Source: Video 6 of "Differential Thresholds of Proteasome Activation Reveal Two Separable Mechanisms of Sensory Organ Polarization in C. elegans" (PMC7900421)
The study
The authors film living C. elegans embryos by spinning disk confocal microscopy to ask how the sensory organs of the head and their dendrites take shape, using fluorescent markers, laser ablation and RNAi.

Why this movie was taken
It is part of the wild-type description (label N2). Green is PAR-6, an apical polarity protein marking sensory organ pores and the apical lumen of pharynx and intestine. Magenta is a mir-124 promoter reporter, expressed in many amphid (AM) neurons, a labial neuron type (IL1) and, much more weakly, phasmid neurons. Left panel: dorsal/left side view; right panel: head-on view. White arrowheads mark AM pores, a blue arrowhead the phasmids, and a white line other sensilla pores. Early lima bean to 1.5-fold stage; the printed clock runs 00:00 to 02:08 (h:min), about 4 min per frame. Figure images are maximum projections of confocal stacks. Scale bar 5 µm.

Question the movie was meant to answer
How do the positions of the AM pores, AM dendrites and AM neuron cell bodies relate to each other over time?

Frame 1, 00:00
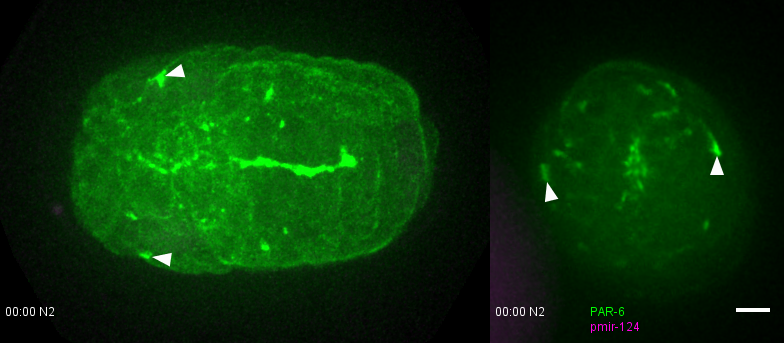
The embryo is building its paired amphids, the main chemosensory organs of the head. Each mature amphid bundles the dendrites of twelve sensory neurons, whose endings meet a glial sheath and a socket cell that lines a pore through the skin. The dendrite tips and glia behave much like a small epithelium, with an apical face that PAR-6 marks. In earlier work, dendrites lengthened partly because their tips were anchored near the nose while the cell bodies moved away; the moving epidermis can also carry tips forward (PMC6400498). Following pore, dendrite and cell body together asks which part moves, and when.

At this early lima bean stage, the amphid cells have already gathered PAR-6 into one focus on each side of the head. Both foci lie at the lateral margins, well behind the anterior tip, and head-on they sit far outside the central pharyngeal signal. Smaller PAR-6 patches between them are probably other sensilla beginning to polarize. The gut is further along: intestinal cells share a nearly continuous apical midline, while the pharyngeal signal is still patchy. The mir-124 reporter is just detectable, about twice the level of the mid-body, as a pale patch beside each amphid focus and a band across the tail where the phasmid neurons form. The amphid neurons therefore already lie beside their pores, but the signal is too weak to show dendrites.

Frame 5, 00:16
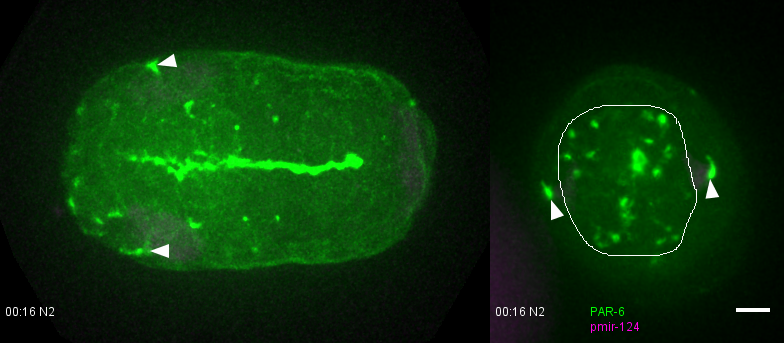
The amphid neurons are raising their mir-124 expression. The faint reporter haze on each side of the head, behind and medial to each amphid PAR-6 focus, has grown roughly two- to threefold since 00:00, and the tail band where the phasmid neurons lie has about doubled. The haze probably marks clustered amphid cell bodies, almost against their pore, so any dendrite must still be very short. The foci themselves stay lateral and well behind the tip, with a forward shift of only about 1 µm, so neither part has yet clearly moved away from the other.

The other sensilla polarize further, as scattered PAR-6 patches become discrete puncta. Several already lie at the anterior margin, and head-on they form a field around the pharynx with the amphids just outside it. The amphid pores therefore still have to reach the nose, probably carried by their own cells or the epidermis.

The pharyngeal cells also consolidate their apical surfaces: PAR-6 patches merge along the midline and close most of the gap to the intestine by 00:12–00:16, as expected when neighbouring gut epithelia align one lumen.

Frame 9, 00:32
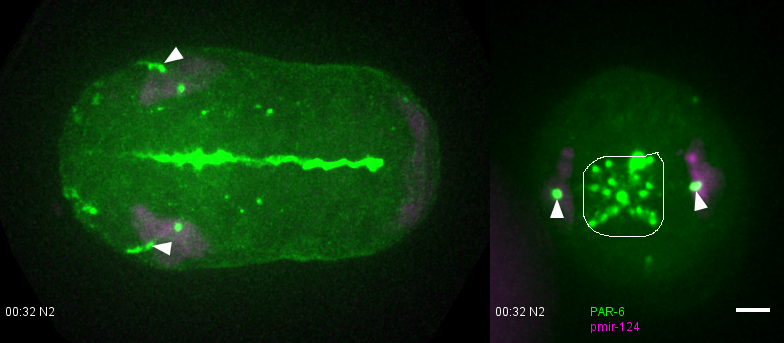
The non-amphid sensilla now converge on the midline ahead of the amphids. Their PAR-6 puncta draw in steadily around the central, probably pharyngeal, focus, and the field they occupy shrinks from about 20 to 12 µm across as they sharpen into a radial array. The coordinated inward movement suggests that shared tissue remodelling, perhaps contraction or rearrangement around the future mouth, gathers the pores together, though PAR-6 alone cannot identify the force.

The amphid pores follow more slowly. Head-on they close from about 24 to 20 µm apart, half the field's change, so a gap opens between them and the array; in the dorsal view they stay about 27 µm apart. Each focus compacts head-on into a round spot but remains a short streak along the head-tail axis in the dorsal view, as expected if its apical surfaces are aligning lengthwise.

A second PAR-6 focus condenses on each side, which the study's PAR-6 movie marks as the deirid pore. It moves forward by 1–2 µm and now overlies the amphid neurons in projection, while the amphid pores have barely advanced.

The amphid neurons express more mir-124 reporter, and their cell bodies visibly flank each pore at nearly the same level along the body. No extended dendrite separates them, so substantial lengthening still lies ahead.

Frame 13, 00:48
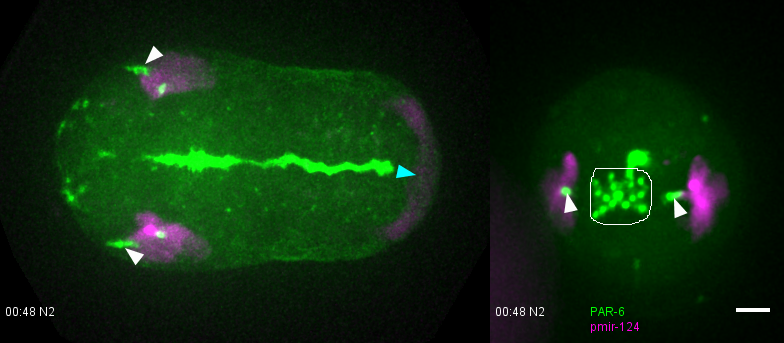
The amphid pores have started to leave their neurons behind. In the side view each PAR-6 streak advances about 2 µm toward the nose, while the reporter-marked cell bodies shift forward by 1 µm or less, so the pore now projects ahead of the cluster. Head-on, one pore leads: it moves about 3–4 µm inward and leaves its cell bodies, with a faint reporter bridge to it visible by 00:44, probably the first short dendrites. Its partner moves only about 1 µm and still overlaps its neurons. Both pores advance equally in the side view, and the gut lies off-centre head-on, so this side difference may be partly a tilt of the head.

Initial dendrite growth here therefore comes from a tip moving forward, not from cell bodies retreating. In other work, migrating epidermis carries attached amphid tips anteriorly (PMC6400498). That fits here, because each deirid pore also advances, by nearly 3 µm over the almost stationary neurons, as if the head's skin were moving as a sheet; the epidermis itself is unlabelled.

The other sensilla keep converging, their field shrinking from about 12 to 9 µm. The leading amphid narrows its gap to them, so that side is beginning to join the gathering. Stronger mir-124 reporter now makes the amphid cell bodies dependable landmarks.

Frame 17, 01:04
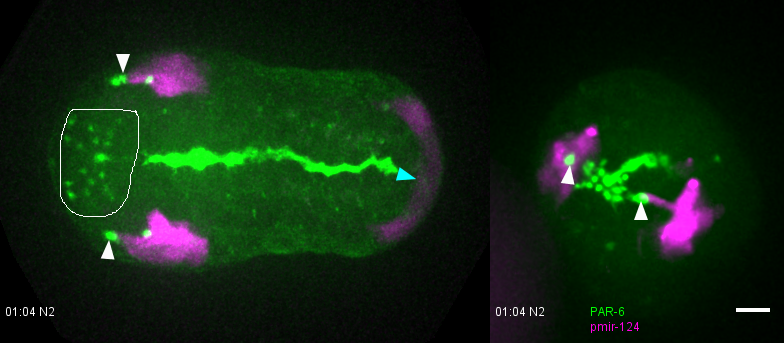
The amphid neurons now have visible dendrites joining their cell bodies to pores moving away ahead of them. In the side view, reporter-filled processes reach forward to the PAR-6 foci on both sides; one pore advances about 3 µm and the other about 1.5 µm, while the cell bodies retreat by 1 µm at most. The pores are also drawing inward, from about 26 to 23 µm apart. Head-on, one bridge lengthens from about 1 to 4 µm as a short, thick bundle. The tips stay at the PAR-6 focus throughout, which fits dendrites drawn out by an attached, advancing pore, though active growth at the tip could look similar.

That pore closes a gap of about 3 µm and by 01:04 almost touches the other sensilla, whose array tightens to roughly 7 µm across.

The other amphid's pore still overlaps its cell bodies, but the gut lumen now appears oblique, so this head is tilted. Tilt would superimpose one pore on its deeper neurons and stretch the opposite bridge, so the side difference is probably largely projection. The head-on embryo has also begun to roll, its pore-to-pore axis swinging about 25°, while the side-view embryo shows no roll.

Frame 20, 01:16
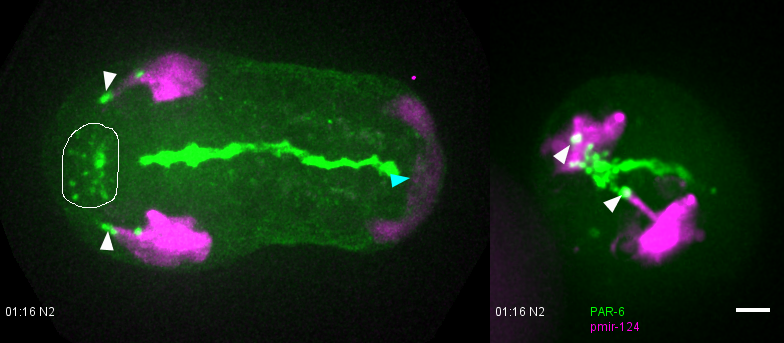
The amphid pores are now turning more sharply inward toward the midline as well as advancing, and their dendrites follow. In the side view the pores close from about 23 to 19 µm apart, faster than before. One advances about 2 µm while swinging inward, so its dendrite lengthens by about 2 µm and curves; the other mainly shifts inward. The cell bodies hardly move, so growth still comes from tip displacement, with PAR-6 remaining at the leading end. This path fits pores joining the same convergence that gathers the other sensilla, whose field shrinks from about 15 to 12 µm across in this view.

The deirid pores, now just in front of the neurons, keep up the steady forward movement they have shown since about 00:16, another 1.5 µm here. Two separate skin organs advancing together make a shared moving tissue such as epidermis a likely carrier, though it remains unlabelled.

Head-on, the pores also approach, from about 12 to 10.5 µm apart. One dendrite bundle becomes longer and straighter, but the gut appears longer in projection, suggesting more tilt, which makes that extra length unreliable as a measure of growth. This head has rolled about 45° since 00:48 while the side-view one has not, so the two panels are evidently different embryos.

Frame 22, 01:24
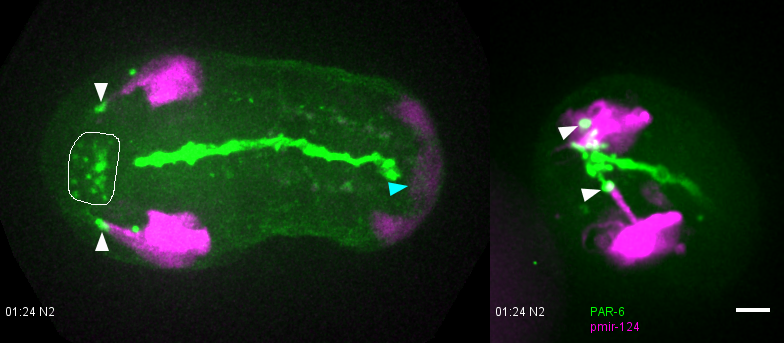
The amphid pores keep converging with the other sensilla, mostly inward now and less forward. In the side view they close steadily from about 19 to 17 µm apart while advancing only about 1 µm, and one does most of the inward travelling. The sensilla field narrows by a similar amount, from about 12 to 11 µm, so each pore keeps much the same gap to it. Pores and sensilla converging together is what one shared, contracting tissue would produce, though two separate pulls are not excluded. The pores now lie level with the field's rear row.

The cell bodies stay about 23 µm apart and shift by less than 0.5 µm, so the inward movement belongs to the pores, and the dendrites are redirected more than lengthened. With the cell bodies this steady, the convergence cannot be explained by the embryo turning.

On the side that moves most, the deirid pore advances about 1 µm and separates laterally from the dendrite: the two organs' paths now diverge, amphid toward the mouth and deirid along the flank. Head-on, the pores end about 10 µm apart; the gut again projects longer and this head rolls further, so tilt still limits length comparisons.

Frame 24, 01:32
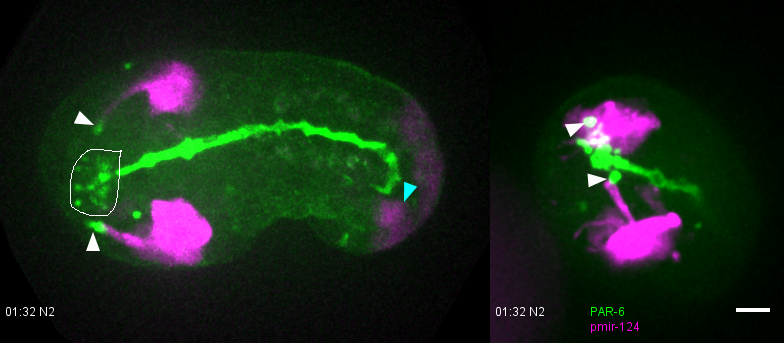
The amphid pores gain only a little on the other sensilla, because the side-view embryo has begun to roll. The sensilla field shifts about 2 µm sideways with one pore, while both deirid pores move the opposite way. The pores close from about 17 to 15 µm apart, but the cell-body groups also close by 1–2 µm, which the roll alone would produce. Allowing for that foreshortening, each pore moves inward by perhaps 0.5 µm, a clear slowing. The head-on embryo, a separate animal, agrees: its pores close by under 1 µm and one nearly touches the central array.

The dendrites change little in length, and the fainter one now shows as a continuous curved process up to its pore. Both deirid pores now stand clear of the dendrites.

The pharyngeal lumen reaches forward into the sensilla field, closing a gap of about 2.5 µm. In other work, arcade cells polarize to link pharynx and mouth, a plausible cause, although the roll contributes. The deeper ventral indentation and hooked hindgut suggest early elongation, seen more from the side.

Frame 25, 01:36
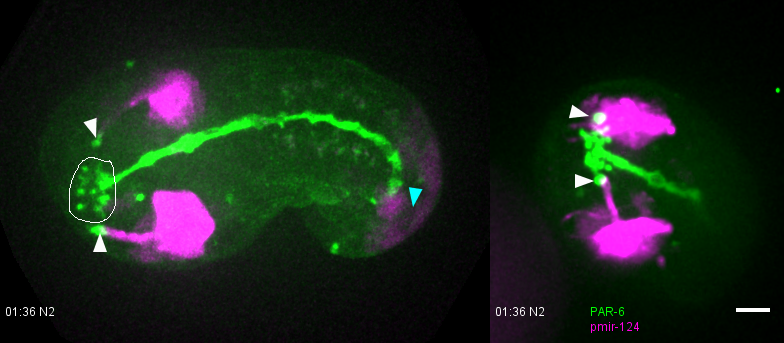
The amphid pores make almost no real gain toward the midline, because most of the apparent motion is the embryo still rolling. In the side view the pores close from about 15 to 13 µm apart, but one does nearly all the travelling and its cell bodies shift the same way, so the two cell-body groups close by about 2 µm as well. The head-on embryo supports this: its pores stay about 9 µm apart. The side-view dendrites keep nearly the same length, so the stretching seen earlier has slowed, at least over this interval.

Head-on, the array lies between the two pores, with only a sliver separating it from the nearer one, as at 01:32. PAR-6 stays at the dendrite's end as pore and process swing together, which supports firm attachment.

Below the farther cell-body group in the side view, a faint thin reporter-filled process is visible on the ventral side, away from the dendrite. It is probably the amphid axon commissure, which the study marks in the same place in another movie.

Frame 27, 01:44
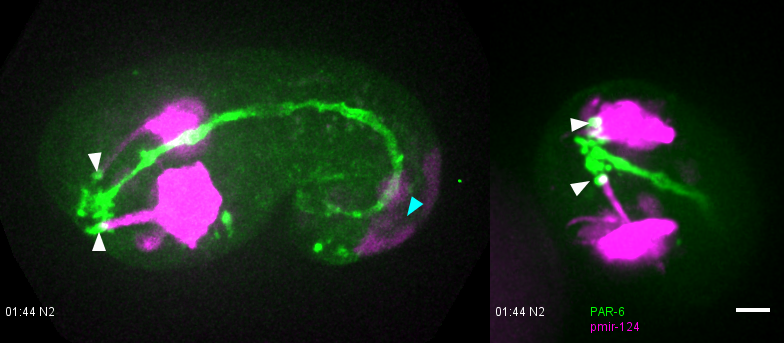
The embryo is now rolling onto its side, and this explains most of the apparent meeting of the amphids. In the side view the pores close from about 13 to 7.5 µm apart, but the two groups of cell bodies close in nearly the same proportion, and one now lies over the pharyngeal lumen. Foreshortening of the left-right axis does this without moving any cell. In the head-on embryo, which had already rolled and is now steadier, the pores approach by only about 0.5–1 µm, so true convergence is slow.

The dendrites keep nearly the same length in the side view, and PAR-6 stays at their ends, supporting continued attachment. The other sensilla crowd together and overlap one pore, probably also through projection.

The amphid neurons are also extending axons: by 01:40 a thin reporter-filled process crosses from the farther cell-body group over the pharynx, as expected for the ventral amphid commissure. The same neurons are thus wiring up behind while their dendrites reach the nose.

The tail folds further beneath the body and the hindgut hooks forward, consistent with continuing elongation. A PAR-6 streak brightens ventrally behind one amphid cluster, at the place the study's PAR-6 movie marks as the excretory pore.

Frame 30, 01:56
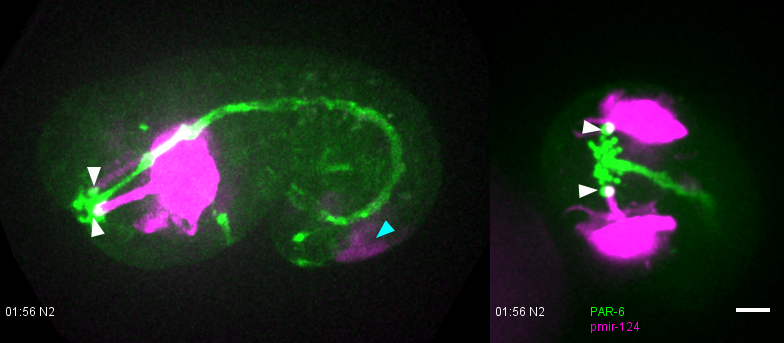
The amphid pores have stopped converging and now sit at opposite edges of the sensilla array. They seem to meet in the side view, closing from about 7.5 to 3.5 µm apart, but their cell-body groups merge in projection too, as rolling would cause. In the head-on embryo, a separate animal, the pores stay 8–9 µm apart and widen slightly, which fits a stable spacing.

The dendrites are not visibly lengthening. In the side view the brighter bundle stays near 8 µm, with PAR-6 at its tip. Head-on, the clearer bundle appears to shorten from about 7 to 4 µm, while the opposite pore just clears its cell bodies. Lessening tilt, and brightening cell bodies hiding the bundle's base, explain both better than retraction, and the returning symmetry fits the earlier side difference being largely projection. Pore, dendrite and cell bodies therefore hold their arrangement for now.

The tail and phasmid neurons sweep forward along the ventral side by roughly 3–5 µm as the body elongates. The ventral PAR-6 streak lengthens toward the surface, consistent with a forming excretory duct and pore.

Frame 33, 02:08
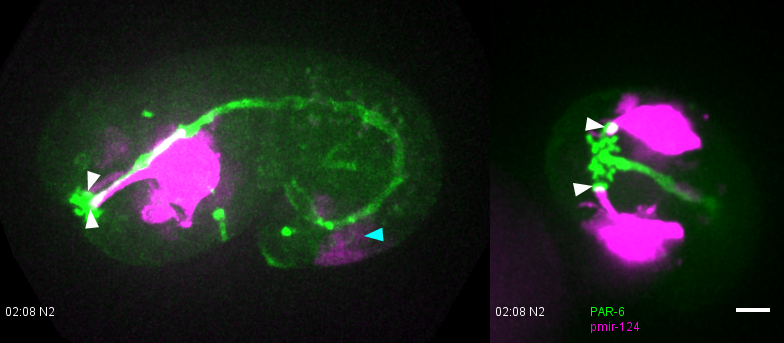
The amphids keep their pores at opposite edges of the sensilla array, so this last interval preserves the established layout. Head-on, the pores stay about 9 µm apart and the clearer dendrite bundle remains near 4–5 µm. In the side view both pores now overlap, and that embryo's brighter bundle swings onto the pharyngeal lumen and looks a little longer; continued rolling probably exposes more of it, so I would not call this growth.

At the clearer pore head-on, PAR-6 extends beyond the reporter-filled tip. This could be apical surface belonging to unlabelled glia, or to neurons without the reporter.

Over the whole movie, pores travel forward and inward, with the forward part fading first, while cell bodies largely stay behind and dendrites span the widening gap. That supports attached tips being carried, although the carrier remains unseen.

The tail and phasmid neurons advance another 2–3 µm beneath the body as it elongates. The presumed excretory streak now ends in a sharper inner focus.

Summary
Each amphid neuron's dendrite joins a cell body to an apical, PAR-6-rich pore on the head. At 00:00 the amphid pores were lateral and well behind the nose, and a barely detectable mir-124 reporter already placed the cell bodies beside them; it brightened steadily from there. The other sensilla gathered centrally from about 00:16 to 00:48. The amphid pores advanced from about 00:36, with reporter-filled dendrites clear by 01:04. They moved inward over the same period: in the side view from about 26 µm apart at 00:48 to 23 at 01:04 and 17 at 01:24, while the cell bodies stayed about 23 µm apart. Head-on, in what is evidently another embryo because it rolled earlier, the pores closed from about 24 µm at 00:16 to 9 µm by 01:32, the cell bodies only from about 20 to 16. By about 01:36 the pores flanked the sensilla array, and dendrite lengthening had slowed. Later apparent meeting in the side view came from rolling; head-on, the pores stayed 8–9 µm apart. The pattern fits attached tips being carried, probably by epidermis as shown in other work (PMC6400498), but the carrier and forces are not visible here.

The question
The movie answers this clearly for relative positions, but only partly for lengths and mechanism. Pore and cell bodies begin side by side (00:00–00:32). The pore then leads (00:48), and the dendrite spans the growing gap with PAR-6 at or near its tip (01:04–02:08). The cell bodies largely stay lateral and behind (00:48 against 01:24), so the dendrite lengthens mainly because its pore end moves. Roll and tilt distort distances in these projections, in the side view mainly after 01:24 and head-on from about 00:56, and explain most of the side difference. Reporter is too faint at first to outline single cells or dendrites, and nothing here separates passive towing from active tip growth. The study's companion movies favour towing: dendrite tips sit at the front edge of labelled epidermis, and a pore next to ablated epidermis lags while other sensilla still gather.

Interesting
1. The amphids join late. Other sensilla gather first; the amphids then move forward and inward together, with the forward part fading by about 01:16–01:24 and the inward part after 01:24. This could mean two overlapping driving tissues. I am confident that the amphids lag, less of the cause. Labelled epidermis and myosin, with local laser cuts, would test it.

2. The second PAR-6 focus on each side, marked as the deirid pore in the study's PAR-6 movie, moves forward about 8 µm from 00:16 to 01:24, passing over the almost stationary amphid neurons. Its pace resembles the amphid pore's from 00:32, though it starts earlier and does not turn toward the mouth. Epidermis sliding forward as a sheet could carry both, with a separate pull drawing only the amphid inward. The movement is fairly certain, the cause is a guess. Tracking both pores against labelled epidermal junctions would test it.

3. The pharyngeal lumen reaches the sensilla field between 01:24 and 01:36. Mouth formation and sensory gathering might be mechanically linked. The contact is moderately certain because roll contributes; the link is speculative. Ablating arcade cells while tracking the pores in three dimensions would test it.

